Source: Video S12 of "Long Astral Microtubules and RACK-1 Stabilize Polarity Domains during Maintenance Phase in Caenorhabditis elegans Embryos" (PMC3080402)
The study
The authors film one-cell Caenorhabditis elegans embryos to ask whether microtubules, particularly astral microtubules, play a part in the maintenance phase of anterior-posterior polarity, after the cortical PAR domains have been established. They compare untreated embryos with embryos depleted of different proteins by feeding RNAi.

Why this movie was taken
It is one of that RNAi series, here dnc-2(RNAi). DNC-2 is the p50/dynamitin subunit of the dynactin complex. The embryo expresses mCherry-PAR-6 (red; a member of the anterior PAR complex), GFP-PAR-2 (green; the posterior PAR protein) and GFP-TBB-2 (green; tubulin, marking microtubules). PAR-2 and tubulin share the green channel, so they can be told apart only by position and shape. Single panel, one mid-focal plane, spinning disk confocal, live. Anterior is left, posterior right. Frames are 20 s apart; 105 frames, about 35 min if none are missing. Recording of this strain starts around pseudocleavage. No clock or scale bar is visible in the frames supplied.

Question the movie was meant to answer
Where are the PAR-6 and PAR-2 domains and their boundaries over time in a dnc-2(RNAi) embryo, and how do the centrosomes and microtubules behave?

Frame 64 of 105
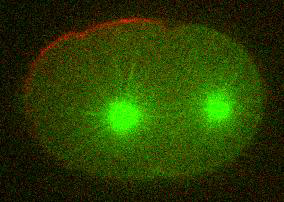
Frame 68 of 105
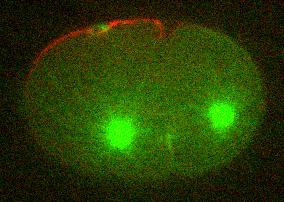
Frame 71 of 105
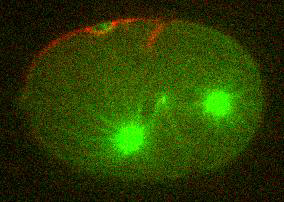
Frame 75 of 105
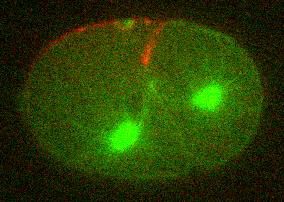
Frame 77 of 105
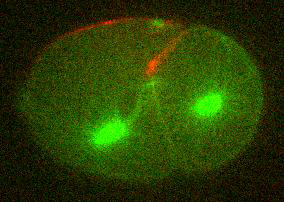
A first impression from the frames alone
A one-sided furrow appears to hook the midzone and draw the separating spindle poles back together. Seen: a spot in the tubulin/PAR-2 channel starts at a lower cortical notch (frame 66), moves to mid-width by frames 71-72 and crosses the pole-to-pole line. A strand joins it to the anterior centrosome. Pole separation meanwhile falls from about 42% to 35% of embryo length, then recovers, and the axis tilts back. Known: poles normally keep separating through cytokinesis. Inference: an ingressing fold pushing a tethered midzone sideways, like a string pulled at its middle, would bend the bridge and bring the poles together. The furrow would then be exerting force on the spindle. The spot may instead be a microtubule structure without membrane, since the line behind it is faint until about frame 81.

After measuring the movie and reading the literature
Lopsided cleavage furrow bends spindle remnant, poles approach
In one worm embryo depleted of a dynein helper protein, the dividing fold cuts in from one side, appears to pick up the microtubule bundle between the spindle poles and carry it past the spindle axis, and as this happens the poles come about a sixth closer before separating again; whether the fold causes the approach is untested.

What would decide this case cannot be done here: a membrane marker, 3D pole positions, and a midzone cut or weakened myosin. Cause is therefore untested; what follows is geometry and timing in one embryo per condition.

The spindle in this dnc-2(RNAi) embryo forms transversely, swings towards the long axis during anaphase and lies low in the cell. A red, PAR-6-positive furrow enters from above and a nearly unlabelled one from below. Poles separate to 103 px at frame 68 (42% of embryo length), approach to 86 px at frame 73 (35%) and return to 102 px by frame 77. The bright spot starts at the lower notch, lies 12 px below the pole line at frame 68, 7 px above at 69 and 34 px above at 73. Separation turns over at that crossing. The spot brightens there and a strand to the anterior pole becomes strong. I read it as a furrow tip until frame 68 that then carries midzone microtubules; the two furrows meet there at frames 76-78.

The bent distance pole-spot-pole lengthens at about the earlier rate of pole separation while the straight distance falls, as a bent but growing bridge would. A fixed-length string is rejected.

The comparison movies are mixed. Tubulin is hooked on a one-sided fold in 3 of 6 embryos, this one included. In 2 of those 3 (dnc-2, rack-1) the poles dip 16-21% from the crossing and recover. In rab-11(RNAi), the clearest hook, the dip is about 5% and starts before the tip crosses. In rack-1 the bent path grows by about a fifth, and the hook is visible only after the approach begins. Control poles approach about 6% and zen-4(RNAi) poles about 20% with no completed furrow, slowly and late. Approach alone is thus not diagnostic.

Also against tension: the posterior pole moves 18 px and the anterior 6 px although the clear strand goes to the anterior, and separation recovers while the spot is still far above the line. Flow driven by the lopsided furrow could move spot and poles together. Tilt is unlikely from focus but not excluded.

The passages read do not mention the event, and Fig. 4R stops at furrow initiation. The nearest opened paper shows ring forces rotating a cell with its spindle; one-sided furrowing is known. Observation confirmed; furrow pushing is a possible contributor, 0.45.

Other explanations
1. Cytoplasmic flow or internal rotation from the lopsided furrow moves both spot and poles with no tension in the bridge (0.3). For: poles counter-tilt, posterior pole moves 18 px against 6 px, the upper polar body slides later (by eye). Against: turnover at crossing, steadily growing bent path. Not excluded; flow was not measured because the cytoplasm is too noisy.
2. Ordinary late-telophase slackening (0.15). For: zen-4 falls 113 to 88 px over frames 127-144 without a completed furrow. Against, in the main movie: the fall takes 4-5 frames (about 3.5 against 1.5 px/frame), interrupts elongation, reverses, and asters are still saturated. It may explain much of the rack-1 and control declines.
3. Spindle tilt out of plane (0.06). Needs about 33 degrees; posterior pole focus does not degrade, but there is only one plane.
4. Spot is a microtubule bundle without membrane at all (0.05 to 0.1; concerns the spot, compatible with 1-3). For: no secure trailing line in 69-75. Against: notch and line in 66-68, boundary completes there, labelled folds in rack-1 and rab-11.
5. Tracking error from saturated poles (under 0.02): two trackers and the eye agree on the dip.

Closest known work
Nearest opened: PMC11194556 (passages): cytokinetic ring forces rotate the whole AB cell with its spindle to the long axis. Same: ring force moves a misaligned spindle. Differs: via the eggshell and whole-cell rotation, in AB; no midzone hooking or pole shortening in the passages read.
PMC12013513 (passages): unilateral furrow ingression in the one-cell C. elegans zygote. Same: one-sided fold. Differs: no spindle displacement in the passages read.
PMC9799973 (passages): zyg-9 posterior transverse spindles with an anterior furrow and a centralspindlin-dependent posterior one. Same: misplaced spindle. Differs: signalling, not mechanics.
PMC6803361 (passages): rotational cortical flow in compressed zygotes; cites whole-embryo and spindle rotation. Supports the flow rival.
PMC4557309 and PMC4949487: abstract openings only, not opened; central spindle as flexible mechanical link, and asymmetric furrow with spindle tilt in HeLa cells.
LEFT AS NEW: only the measured coincidence of a one-sided furrow tip carrying midzone microtubules across the pole line with a transient reversal of pole separation.

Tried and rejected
Fixed-length string of 103 px predicts 77 px at f73, observed 86 px: rejected. rab-11 as a quantitative repeat: failed (101.5 to 97 px before crossing, back to 99 px after). Trailing-line ridge test in 69-75: inconclusive, not used. Posterior strand: marginal. First pole tracker was noisy and lost poles in other movies; replaced. Tip tracing jumped in rab-11 before about f71 and in rack-1 f67; ignored. rab-11 poles after f84 fade and were not used. First script failed on an import. No zyg-9 measurement was made.

